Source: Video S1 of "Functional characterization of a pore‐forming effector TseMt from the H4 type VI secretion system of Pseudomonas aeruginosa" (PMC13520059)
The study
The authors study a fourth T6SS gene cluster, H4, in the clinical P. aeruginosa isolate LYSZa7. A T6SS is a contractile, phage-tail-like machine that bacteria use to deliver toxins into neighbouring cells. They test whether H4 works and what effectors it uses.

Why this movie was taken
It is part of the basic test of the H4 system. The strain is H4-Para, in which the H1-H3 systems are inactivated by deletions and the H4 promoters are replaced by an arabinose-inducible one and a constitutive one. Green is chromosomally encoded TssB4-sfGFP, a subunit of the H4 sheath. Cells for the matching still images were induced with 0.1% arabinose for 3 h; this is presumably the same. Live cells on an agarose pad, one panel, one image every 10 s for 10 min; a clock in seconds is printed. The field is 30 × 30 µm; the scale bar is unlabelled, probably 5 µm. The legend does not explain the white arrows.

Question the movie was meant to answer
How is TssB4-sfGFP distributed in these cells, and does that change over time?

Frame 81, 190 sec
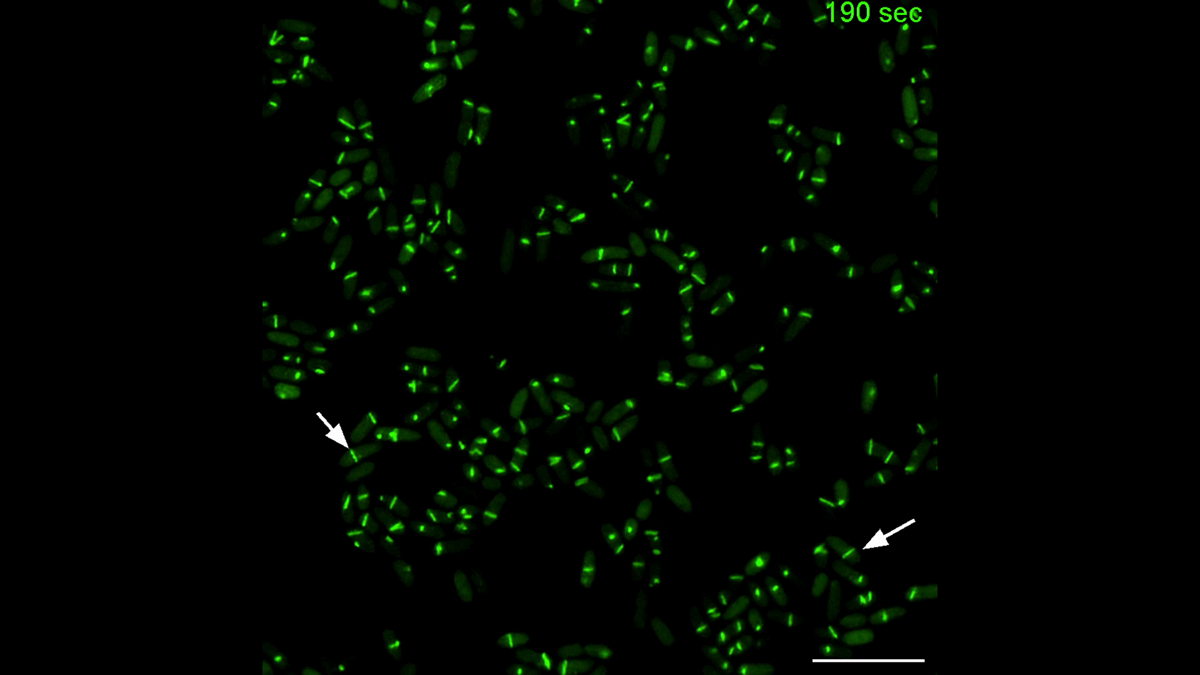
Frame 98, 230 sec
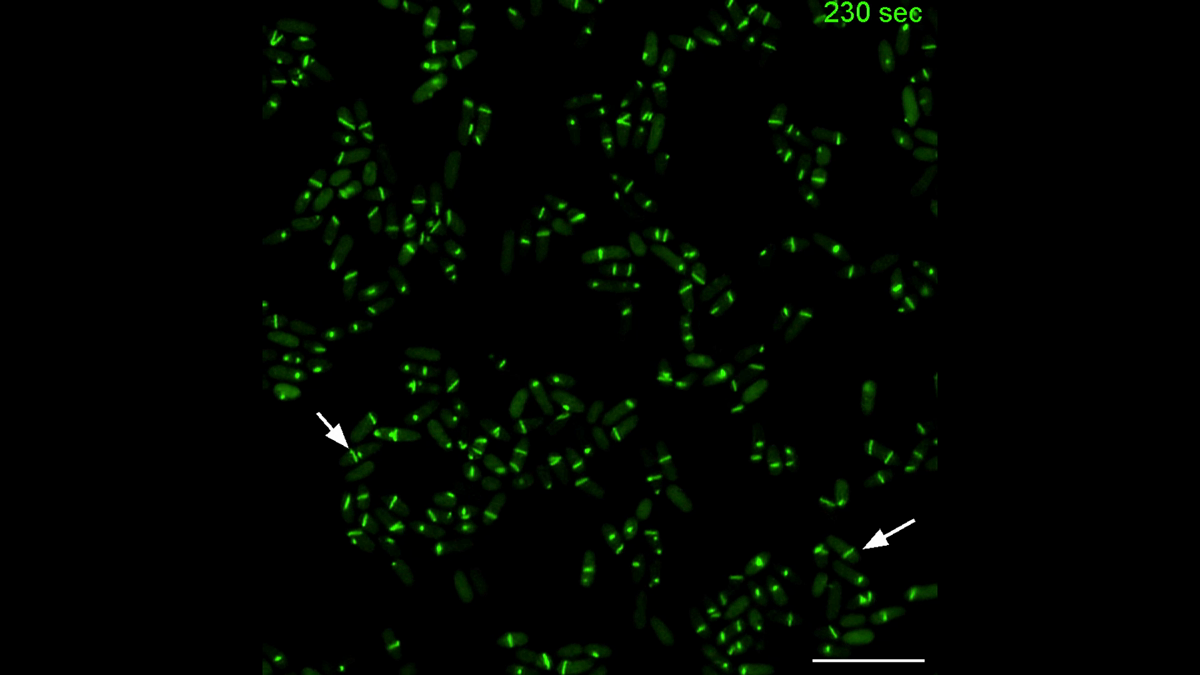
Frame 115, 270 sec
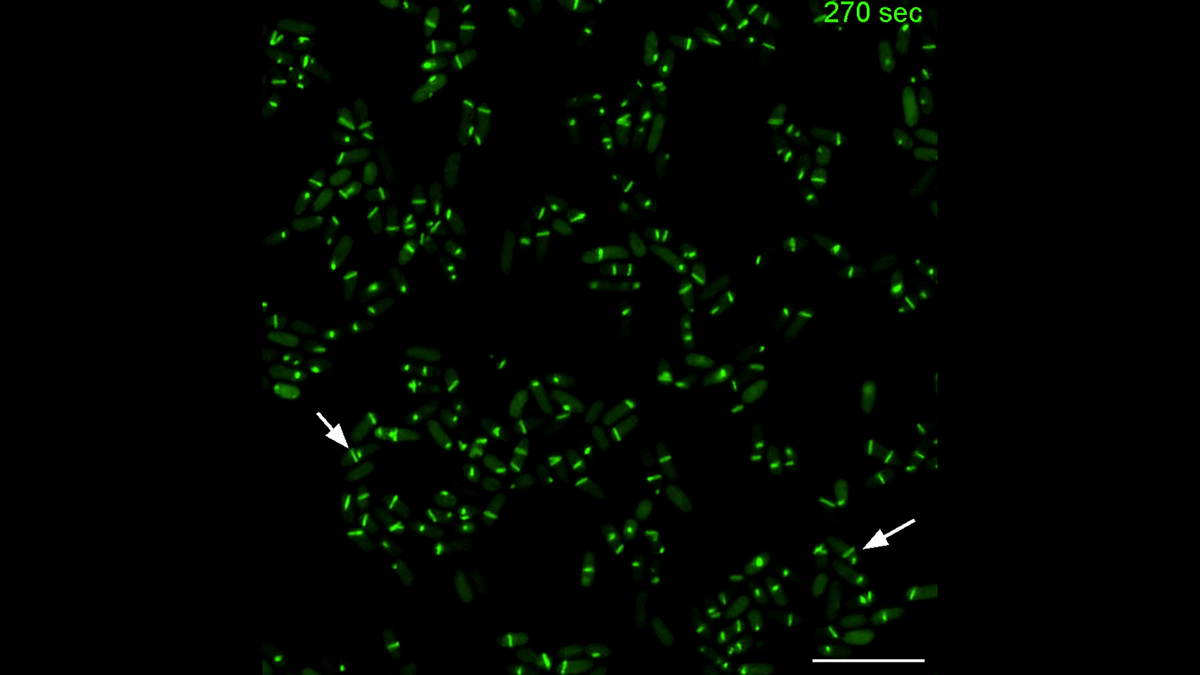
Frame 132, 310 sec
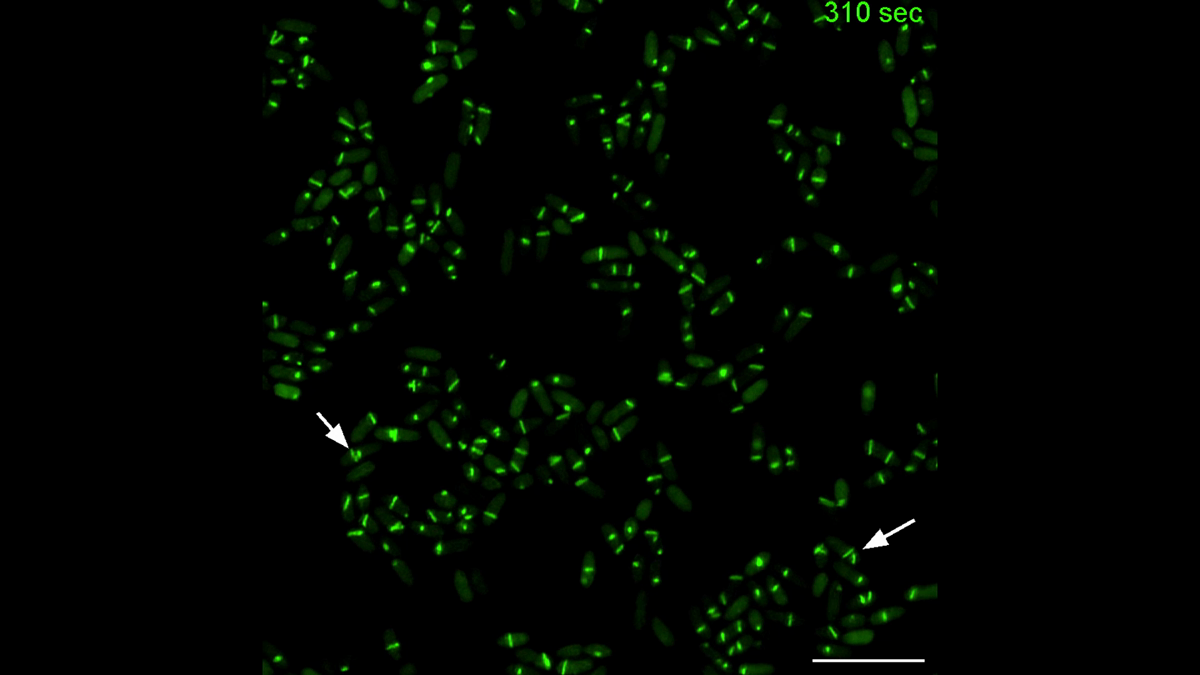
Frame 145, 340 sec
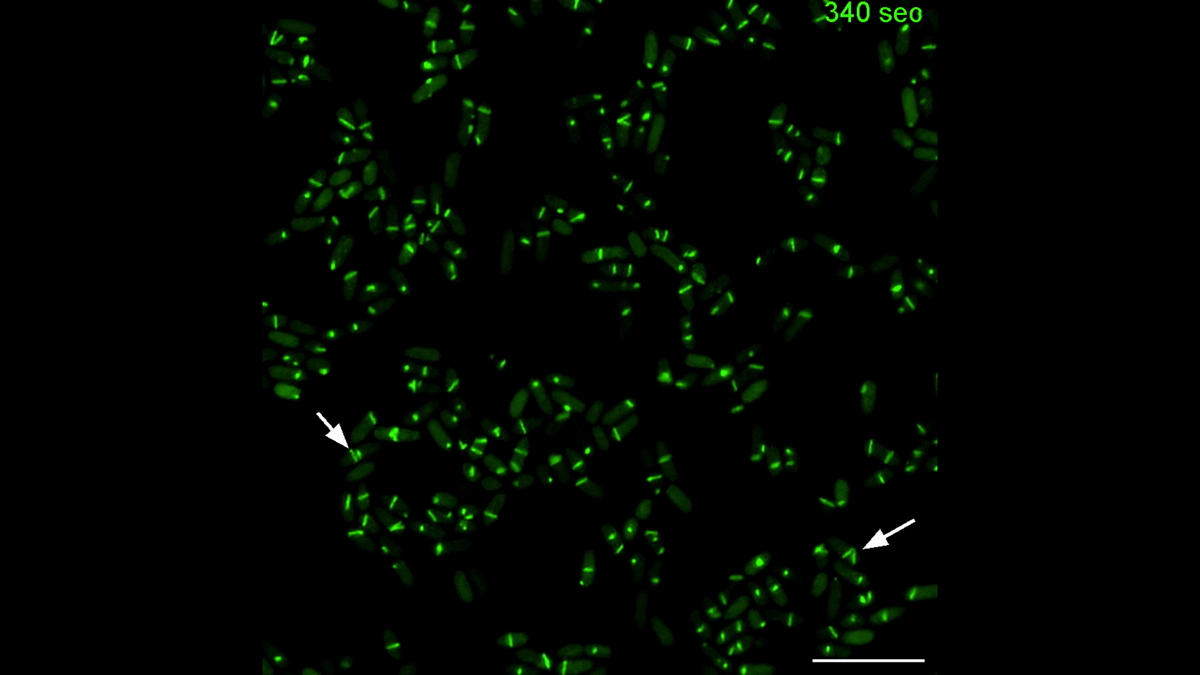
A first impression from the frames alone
A second H4 sheath is built beside a standing one, and the older one then contracts and is removed while the newer survives. Frames: a faint TssB4 spot appears beside the old cross-cell bar at 190-200 s and grows into a rod. The old bar becomes short and thick between 360 and 370 s, and its remains are gone by 410 s. The neighbouring rod stays and is the bar seen to 600 s. Knowledge: ClpV in other T6SSs prefers contracted sheaths. Inference: one cytoplasm can hold sheaths in opposite states side by side, so firing and dismantling are decided per sheath, not per cell. The roughly 40 s clearance is also much faster than in other cells of this movie.

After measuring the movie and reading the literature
Old sheath contracts beside a newer one
In one bacterium a second toxin-gun sheath grows beside an older one, and the older then contracts within 10 seconds; whether its remains are cleared in 40 seconds or simply come to lie on top of the newer rod cannot be settled from this movie, though overlap fits better.

What could not be tested comes first. There is no second colour, z-stack, membrane marker or ClpV4 mutant, Fig 1C could not be opened, and Video S2 labels a different protein. Who dismantles which sheath, and why, is untested.

A type VI sheath is a spring built across a cell; it contracts once and is recycled. In the left-arrowed cell a spot appears beside a standing bar at 190-200 s and lengthens until about 350 s. Between 360 and 370 s the old bar halves in length, 12.6 to 6.1 px, while its neighbour keeps its shape. That part of the finding holds. In this movie 3 of 5 clear contractions happened with another rod standing in the same apparent outline, so sheaths seem to fire one at a time, though without a membrane marker two daughter cells are possible.

The claim that the old sheath was cleared in 40 s is not established. The two bodies close up at 380-410 s and leave one bar. That bar measures about 11,100 units, more than the new rod at 350 s (6,704) or on its growth trend (about 8,150-8,790). In 4 of 4 other contractions 80-108% of the signal remained 40-50 s later. Overlap of remnant and new rod is therefore the better account, about 60%.

Several measurements count against it. Total signal falls from 14,309 to 12,372, about 14%. The survivor equals the remnant-plus-rod sum at 370 s but is below the sums at 380, 390 and 400 s. On the growth trend the excess is only about half of the remnant. The bar at 540-600 s is still brighter than the new rod was at 350 s, which suggests some growth. Real clearance with regrowth stays at about 30%. The later fading of the other remnants is clean only in C; moving objects disturb A and D, and B lasts beyond 200 s.

One detail was overlooked: a small spot stays where the bar's upper end had been, from 370 s to about 450 s, and is gone by 540 s. It resembles the split contraction of enteroaggregative E. coli, but it occurred in 1 of 5 contractions, and a new focus could look the same.

Several slow sheaths per cell are known for P. aeruginosa H2. The source paper says only that H4 sheaths assemble. What is new is a further system doing a known thing, with one weak lead.

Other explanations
1. Real clearance in about 40 s, with the new rod growing from recycled subunits: about 30%. For: total signal does fall 14%, the survivor lies below 3 of the 4 remnant-plus-rod sums, and the final bar exceeds the new rod at 350 s, so it may have grown. Against: needs a jump of about 2,300-2,900 above the growth trend, and 4 of 4 other contractions keep 80% or more at 40-50 s.
2. The old bar tilted or left focus: about 7%. For: single plane, blurred frames, and some other remnants turn into blurred blobs. Against: abrupt, lasting, two pieces at fixed ends at once.
3. The newer rod was the one that changed: about 3%. Against: the upper-right rod keeps L 7.5 px at 350 and 370 s.
4. Far-end spot as a newly seeded baseplate or unrelated focus, not a fragment: at least as likely as a fragment, since it was seen in 1 of 5 contractions. For a fragment: it appears in the same 10 s interval, never elongates, and old signal is nearly accounted for at 370 s (4,569 + 2,888 against 8,054 ± 509 before).
5. The new rod may be contracted, tilted or an aggregate: it is brighter per length (about 930/px against 670/px). So 'sheaths in opposite states' is not shown.

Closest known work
Nearest, opened: PMC6745524. The P. aeruginosa H2-T6SS has multiple dynamic sheaths per cell, extension up to 10 min, extended state at least 5 min. Same: several slow sheaths in one cell. Left as new: only that H4 does this too.
PMC6450956 (opened): EAEC sheaths stay extended 236 ± 106 s; 16.6% of contractions (n = 593) split toward both ends. Same: a two-ended outcome. Differs: one event here, 10 s frames, ends not identified.
PMC6657622 (opened): P. aeruginosa TssB-GFP disassembles in 123 ± 24 s; never more than one sheath per cell.
PMC4239648, PMC5048182 (abstracts only): ClpV recycles contracted sheaths.
PMC3527127 could not be opened.

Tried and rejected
Rejected: bleaching (flat field mean), arrow overlay as source of the spot (the spot fades, the arrow does not), repeated frames (reduced to 61 time points). Right-arrowed cell: a second rod appears at about 240 s but neither contracts by 600 s, so coexistence only. Automated contraction search: 10 hits, 4 clear contractions, the rest moving or crowded objects; it did not return the target event, so it undercounts and no rate is given. Diffuse signal after contraction: the right-hand patch rises slowly (23 to 28), the left-hand patch does not (about 11-13), so release into the pool is not shown. Focus counts in Video S2 did not separate the active from the T6SS-null panel, so are not used.

